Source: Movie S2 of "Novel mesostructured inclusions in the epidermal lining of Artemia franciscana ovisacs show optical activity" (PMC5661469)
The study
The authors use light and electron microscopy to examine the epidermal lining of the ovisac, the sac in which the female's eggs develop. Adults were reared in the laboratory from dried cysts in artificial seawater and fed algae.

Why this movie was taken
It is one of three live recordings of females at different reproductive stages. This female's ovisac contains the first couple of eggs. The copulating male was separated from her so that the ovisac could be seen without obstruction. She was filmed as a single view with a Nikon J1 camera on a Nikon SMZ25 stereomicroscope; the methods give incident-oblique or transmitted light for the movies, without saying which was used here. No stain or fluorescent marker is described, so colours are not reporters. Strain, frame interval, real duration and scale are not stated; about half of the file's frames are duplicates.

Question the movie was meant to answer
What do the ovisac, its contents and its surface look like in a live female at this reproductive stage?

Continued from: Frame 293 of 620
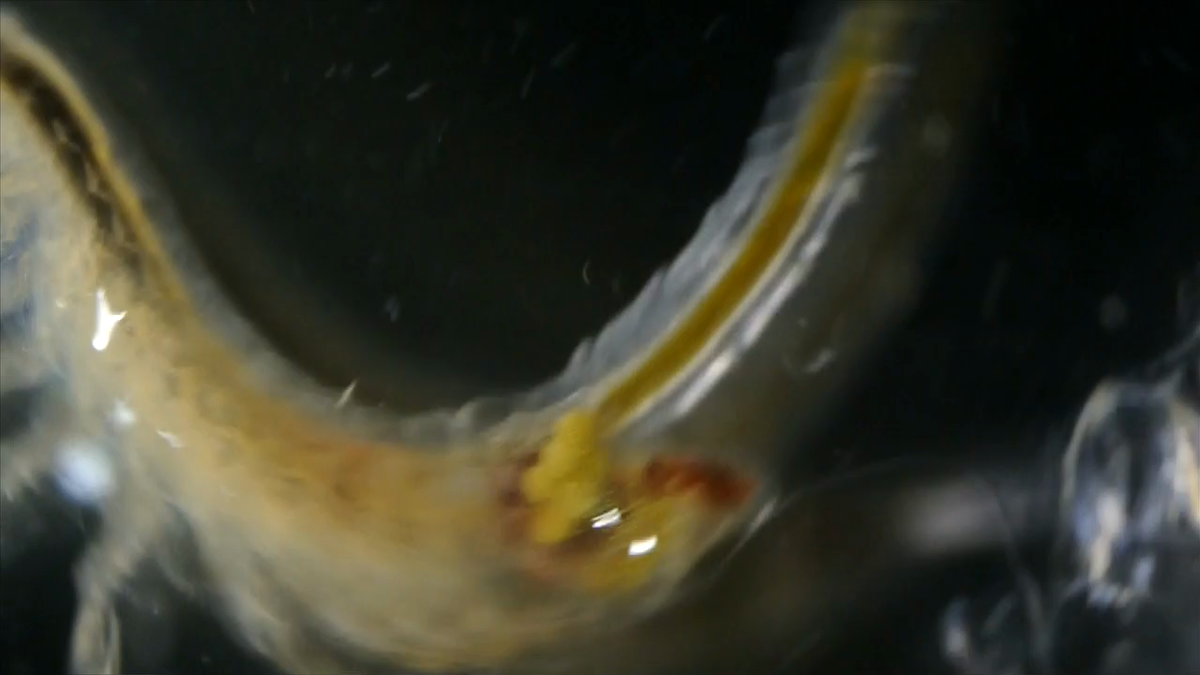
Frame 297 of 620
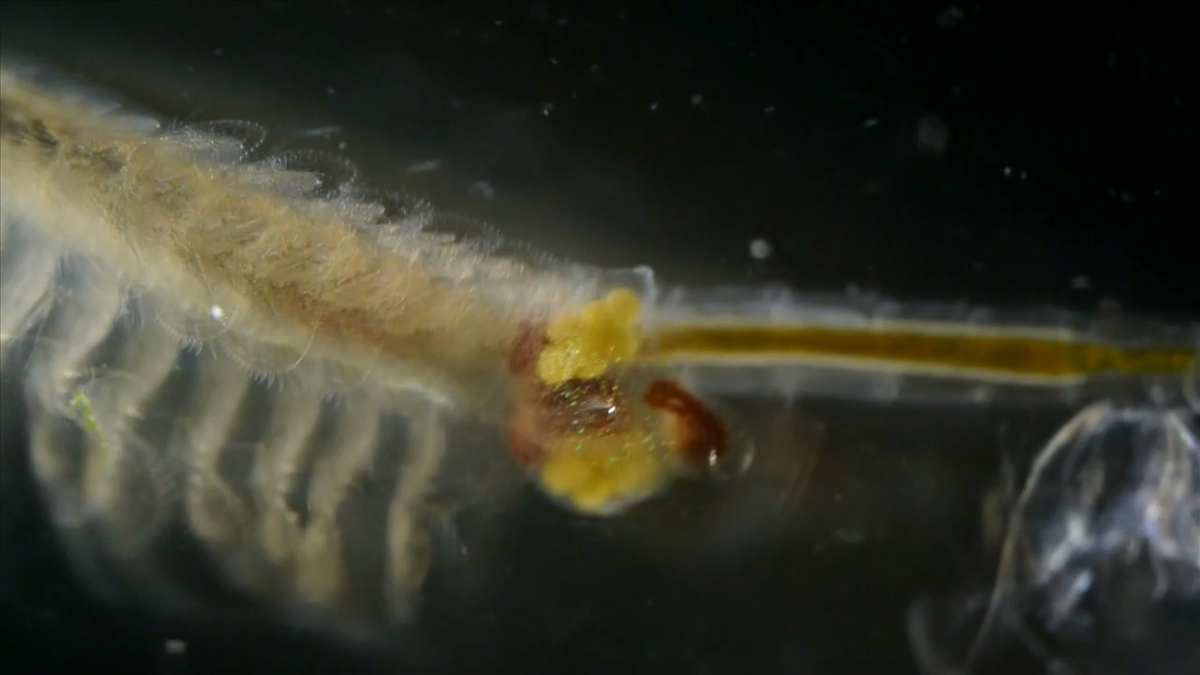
The female springs out of the U as quickly as she entered it: the trunk is nearly straight within about two frames, and the abdomen then settles to level. Dorsal longitudinal muscles have probably relaxed while the opposing ventral muscles, body-fluid pressure and the bent cuticle's elasticity restore the shape; the folds on the abdomen have smoothed out. She also rolls back to the oblique view, with limb parts again on both sides. The limbs first trail toward the ovisac as a group, as after both earlier jerks, then stand out almost parallel. This could be a joint stroke or drag from the trunk's swing, and metachrony has not visibly resumed.

The tailward red-brown lobe is a short, compact hook, separate from the central tissue, as soon as the trunk straightens, whereas it was long and touching just before the jerk. Ovisac muscle probably shortened it during the jerk, though shaking by the bend could have helped. Both yellow masses keep their form and no egg has moved or left, so the pouch withstands violent flexing. The fine glints return over the same tissues, as fixed structures in the lining would.

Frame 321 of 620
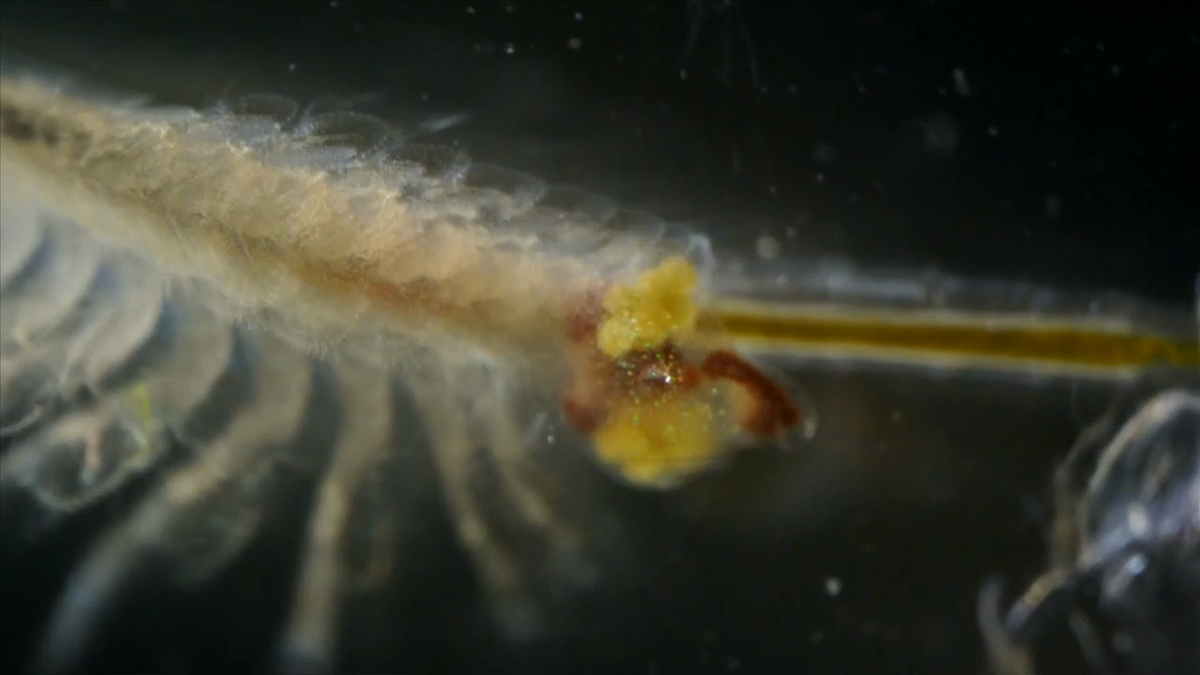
The female has resumed metachronal beating. Rear limbs swept toward the ovisac alternate with a graded fan in which each limb lags or leads its neighbour, and the two postures recur about three times with little drift. The motor rhythm has therefore recovered from the jerk. The abdomen makes only a small rise and fall, and the genital segments creep tailward against the suspended particles, perhaps as the thorax tilts less steeply.

The tailward red-brown lobe holds its hook through the first two stroke cycles, then lengthens toward the pouch tip, and its headward end now meets the central red-brown tissue. This visible continuity suggests one glandular structure, favouring shell gland over separate eggs, though overlap could mimic it. Because the strokes recur without matching changes in the lobe, wall muscle or slight roll explains the stretch better than limb beat. No egg moves or leaves.

The glints stay over the same tissues, and the green fragment turns with its limb, still trapped.

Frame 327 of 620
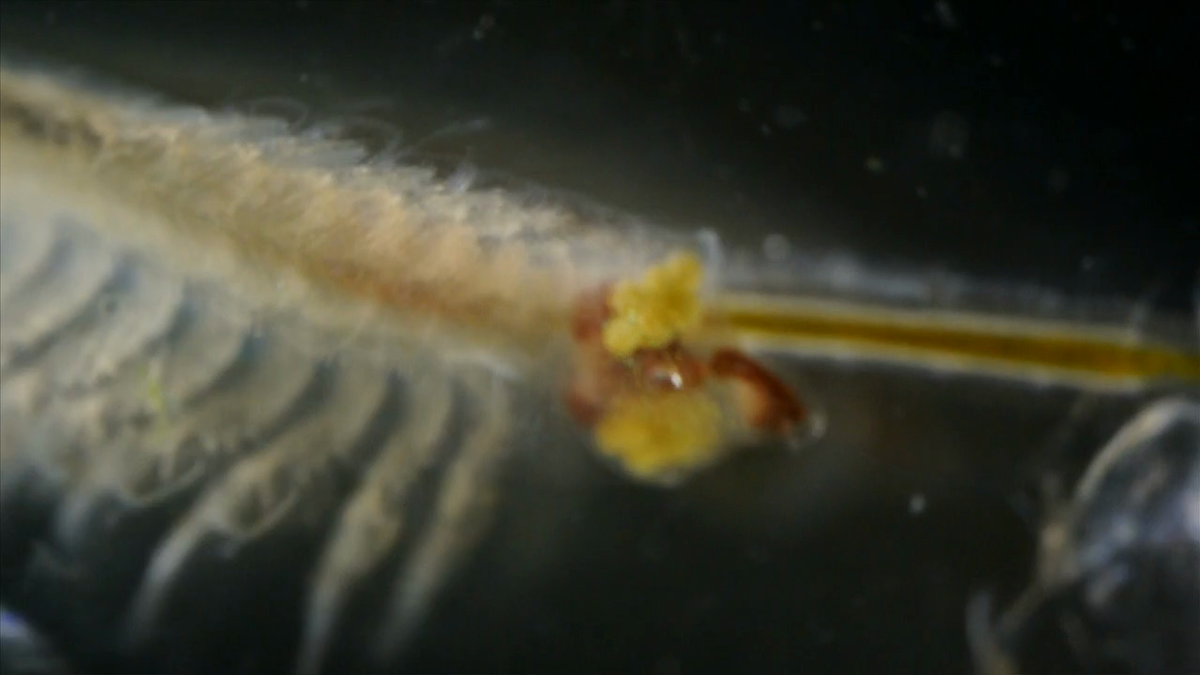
The limbs carry another metachronal wave from the rear of the thorax toward the head. The rear limbs finish their power stroke, tips swept toward the ovisac, then fold for recovery while a more forward limb is still extended. They then reach headward again, straight and ready for the next stroke, as the limbs ahead fold. Folding probably reduces drag on the return, so each cycle gives net thrust. The water supports this: a particle beside the ovisac drifts tailward and in toward the abdomen, while one on the opposite side of the trunk barely moves. The limb beat probably drives that current past the pouch.

The ovisac stays nearly passive throughout. The tailward red-brown lobe keeps its stretched hook and pale interior, again separating its shape from limb phase, and no egg moves or leaves. The lining glints fade as the image softens, so their loss need not be biological. The green fragment swings with its limb and returns to its starting angle, still trapped.

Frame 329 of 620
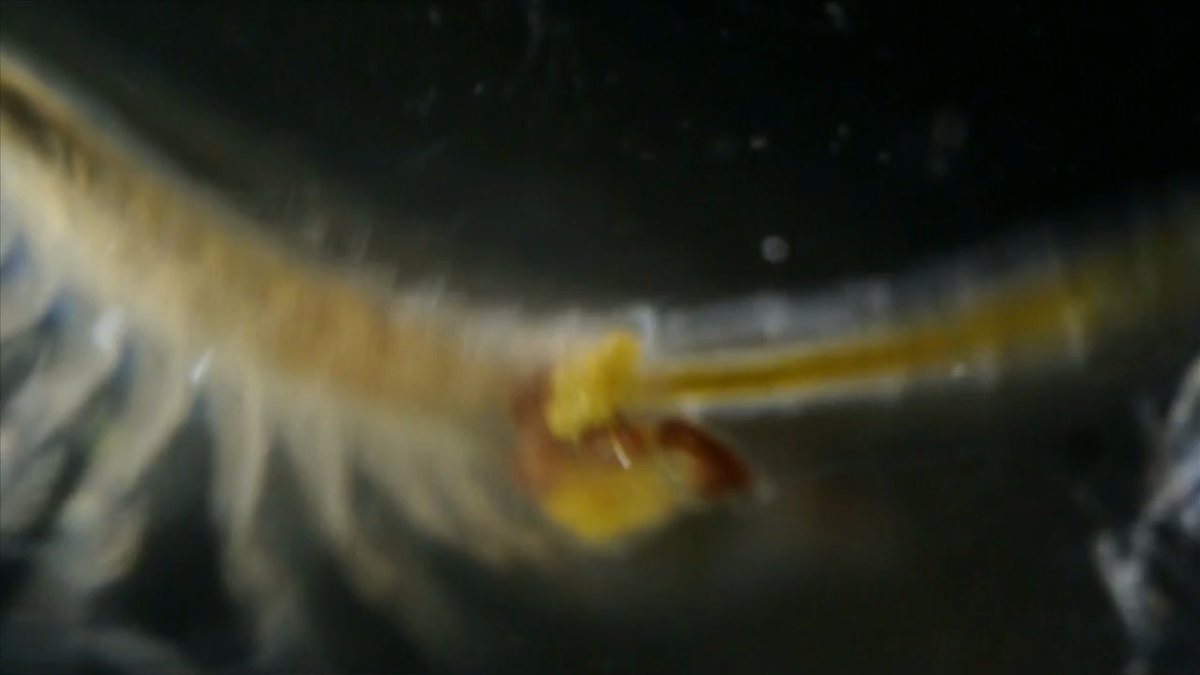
The female jerks again, bending from nearly straight into a shallow U within a frame or two. The limb tips that fringed the far side of the trunk have mostly disappeared, so she has also rolled toward profile. As at frame 293, dorsal longitudinal trunk muscles probably contract together. The abdomen swings dorsally while the genital segments and pouch drop ventrally and headward, the recoil expected when a body flexes in water. A particle just dorsal to them hardly moves, so the animal moved rather than the view. The rear limbs now sweep against the headward side of the pouch; a power stroke or drag could do this. No trigger is visible, and struggle or escape remains likely.

The tailward red-brown lobe keeps its hook and pale interior, so a moderate bend and roll need not flatten it into the band seen at frame 293. The yellow mass nearer the gut narrows again, as roll would produce. No egg moves or leaves. Motion draws the central glint into a streak.

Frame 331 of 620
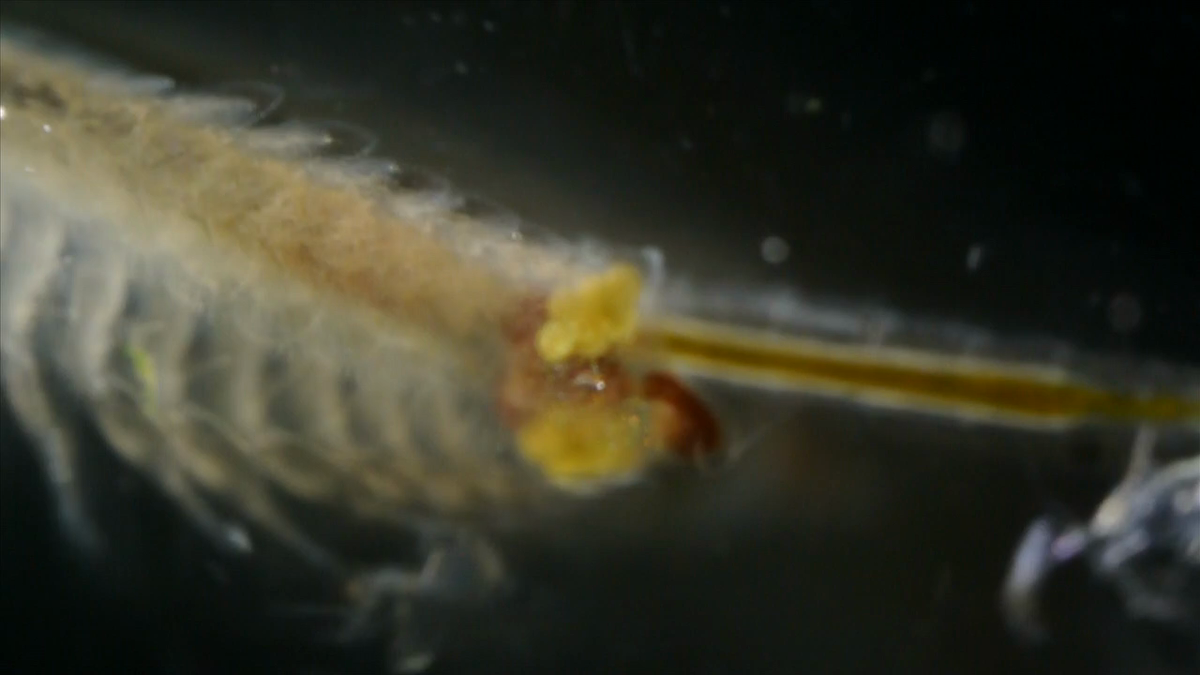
The female releases the jerk within about two frames. The thorax and abdomen return to almost one straight line, with the abdomen dropping just past level. Dorsal muscles have probably relaxed while ventral muscles and the cuticle's elastic recoil pull her straight. The pouch and genital segments rise as the abdomen falls, reversing the earlier recoil, while the particle dorsal to them stays put. Bristled limb parts reappear along the far side of the trunk, so she has also rolled back.

The limbs curve tailward together, as they did straight after all three earlier jerks. This repeat suggests drag or a joint power stroke accompanies straightening; metachrony is not visible yet.

The tailward red-brown lobe turns with the abdomen but keeps about the same length and its hook, so the pouch was probably carried passively. The yellow mass nearer the gut broadens again and shows its rounded units, confirming that its narrowing was mostly roll or blur. No egg moves or leaves. The glints sharpen over the same tissues, and the green fragment remains trapped.

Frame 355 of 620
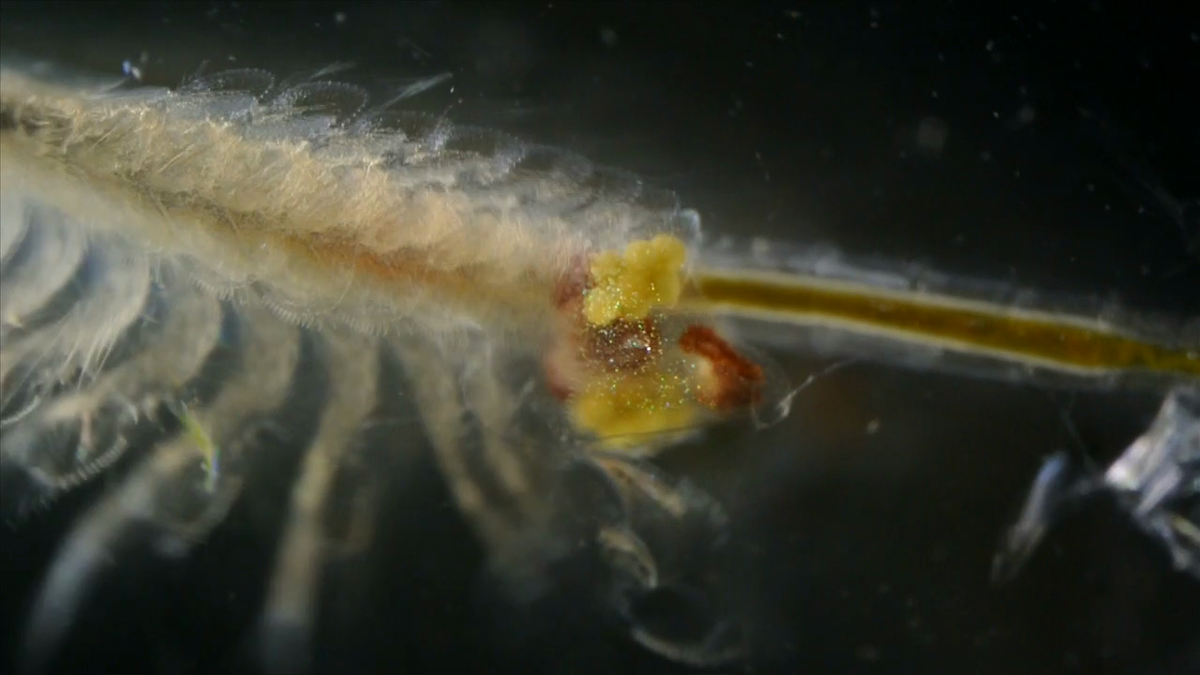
The female regains her metachronal limb beat within a few frames of straightening. The joint tailward sweep breaks into a graded series, with forward limbs folded headward while rear limbs still trail. About three and a half stroke cycles follow, so the motor rhythm recovers from this jerk as it did from the earlier ones. A clump of translucent strands, caught at the limb tips, is carried tailward and comes to lie just beneath the pouch.

The tailward red-brown lobe shortens by about a third into its most compact form around frame 341, then lengthens again into an open hook with a paler interior. The yellow mass nearer the gut is narrow while the lobe is compact and broad once it reopens. The same pairing occurred at frame 79 with the abdomen lowered, whereas here the abdomen is near level, so contraction of the pouch explains it better than passive bending. Some roll remains possible. Afterwards the abdomen sinks as the thorax tilts less steeply, leaving the trunk almost straight. No egg moves or leaves.

The glints go from almost none to dense as the image sharpens, although the abdomen ends lowered, so focus governs how many are seen. They still overlie both tissues. The green fragment remains trapped.

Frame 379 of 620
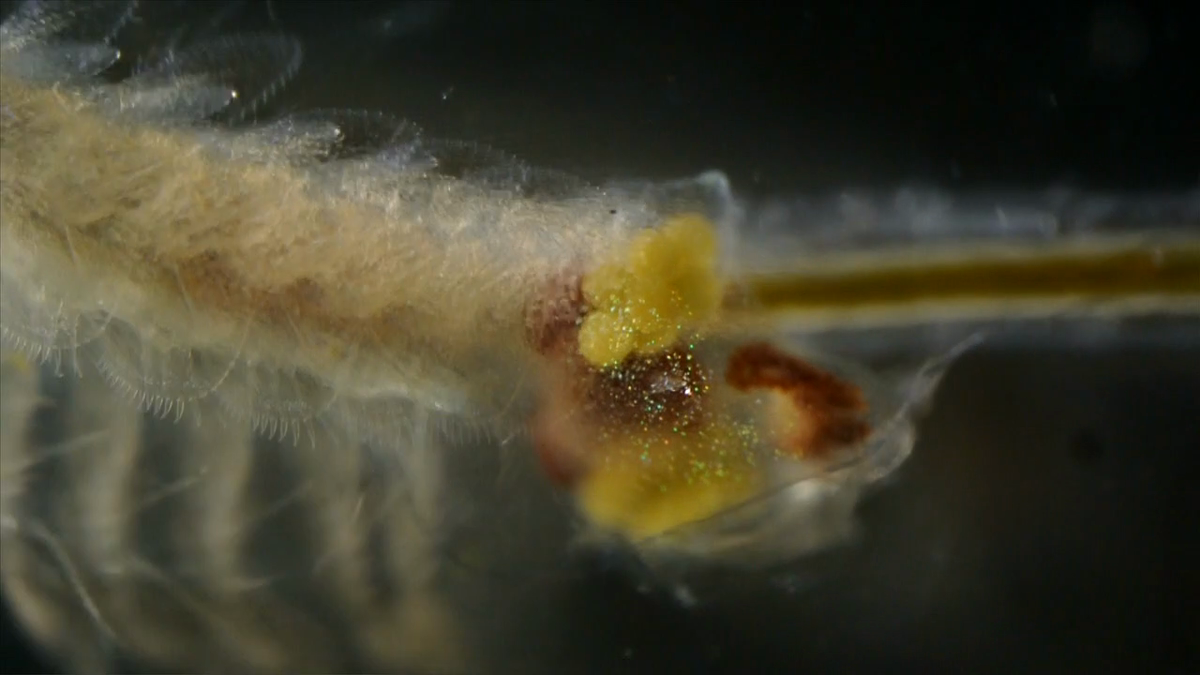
The female bends again and keeps stroking, with no jerk. Her abdomen rises from below level to about level while the thorax tilts more steeply, so the trunk regains a shallow dorsal hollow. Limbs alternate between graded fans and more parallel, trailing groups, meaning the beat continues; everything looks larger only because the view zooms in.

The tailward red-brown lobe lengthens again into a clear hook around its paler interior, its headward end reaching toward the central tissue. This is another turn of the lengthening and shortening seen since frame 63, although roll could contribute. The yellow mass nearer the gut becomes taller and more angular. The translucent strands that drifted in beneath the pouch now lie against its ventral side and tip; they are foreign material, not part of its wall. No egg moves or leaves.

The headward red-brown tissue now appears finely granular, probably clustered secretory cells, which adds support for shell gland over eggs. The glints resolve into separate points, densest over the central brown tissue and adjoining yellow, rare on the tailward lobe. One layer crossing both tissues, such as the lining, explains this better than pigment in the contents.

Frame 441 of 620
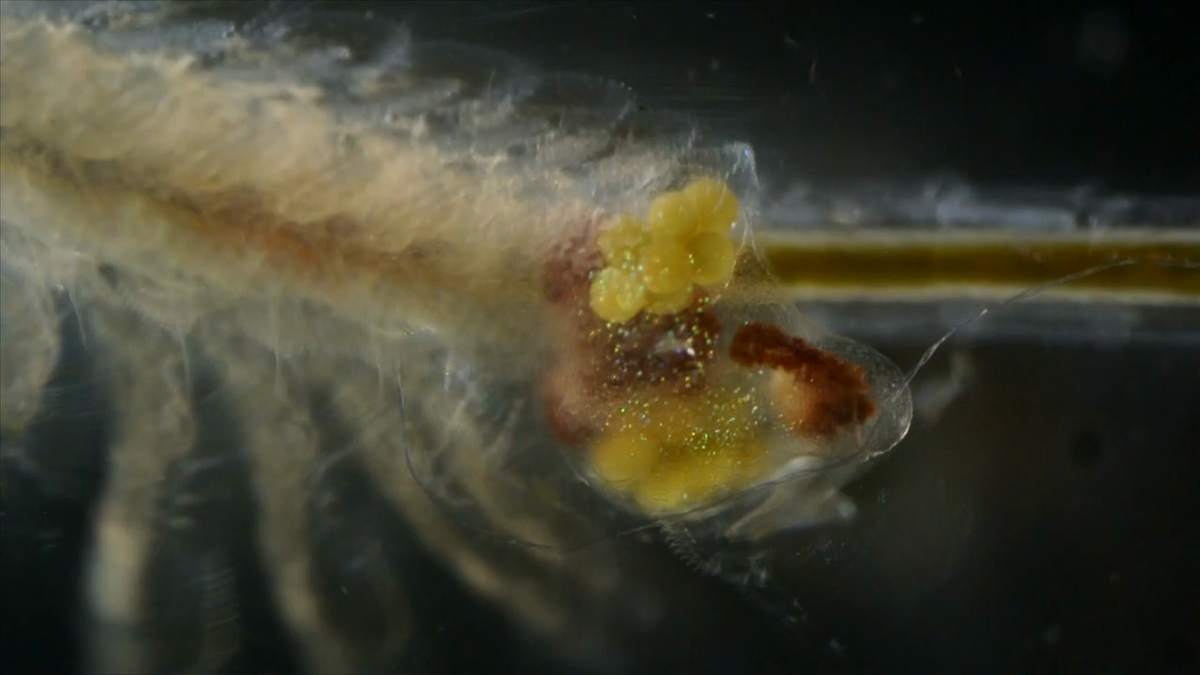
The female is most likely holding a clutch of ripe oocytes in the lateral pouches of her oviducts. The yellow mass nearer the gut resolves into separate, smooth, overlapping spheres of similar size, much better evidence for yolky oocytes than the vague lobes seen before, and around frame 431 the other mass also shows rounded units. Focus reveals them, so they need not have just matured. The red-brown tissue stays coarsely granular, supporting shell gland, and no oocyte moves into the ovisac.

The tailward gland lobe runs through another cycle: it shortens to a compact hook, then lengthens until its headward end comes close to the central gland, while the abdomen only rocks by several degrees about level. The oocyte mass nearer the gut is narrower when the lobe is short and broader when it is long, as if one wall contraction shapes both.

The ovisac wall shows as a thin, smooth, rounded envelope with clear space around the lobe. A fine filament, probably a stray fibre, runs along and beyond it toward the abdomen.

Glints vanish when focus is lost and return in the same region. They stay sparse on the sharply focused oocytes nearest the gut, so they probably belong to a lining over the central pouch, not to oocytes. The limbs keep alternating between headward-curved and tailward sweeps.

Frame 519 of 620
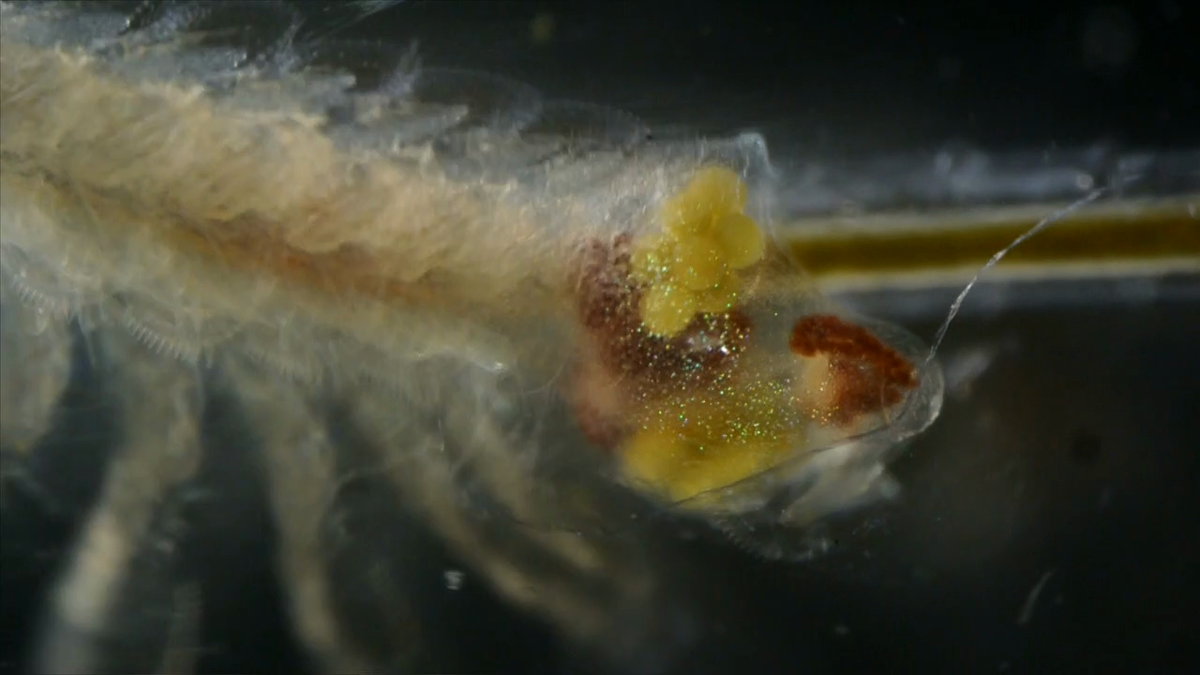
The oocyte mass nearer the gut and the tailward gland lobe change shape together, probably moved by muscles of the ovisac wall. The lobe first forks into two prongs, then lengthens until its headward end meets the central red-brown tissue (about frames 483–497), then shortens into a compact hook with a wide gap. As it shortens, the oocyte cluster narrows and lengthens, its spheres overlapping more but staying separate. The limbs end in nearly their starting fan, so stroke phase does not explain this. The abdomen stays raised by a similar few degrees through the long and the short phase, so the narrowing is not simply passive bending. Slight roll remains possible, since more granular headward red-brown tissue is exposed. No oocyte visibly enters the ovisac.

The limbs keep cycling between headward curves and fans. Short, regular bristle combs at their bases come into view beside the ventral food groove; in *Artemia*, limb bristles filter and move food. The glints persist over the central pouch while the tissues beneath deform, again favouring a lining.

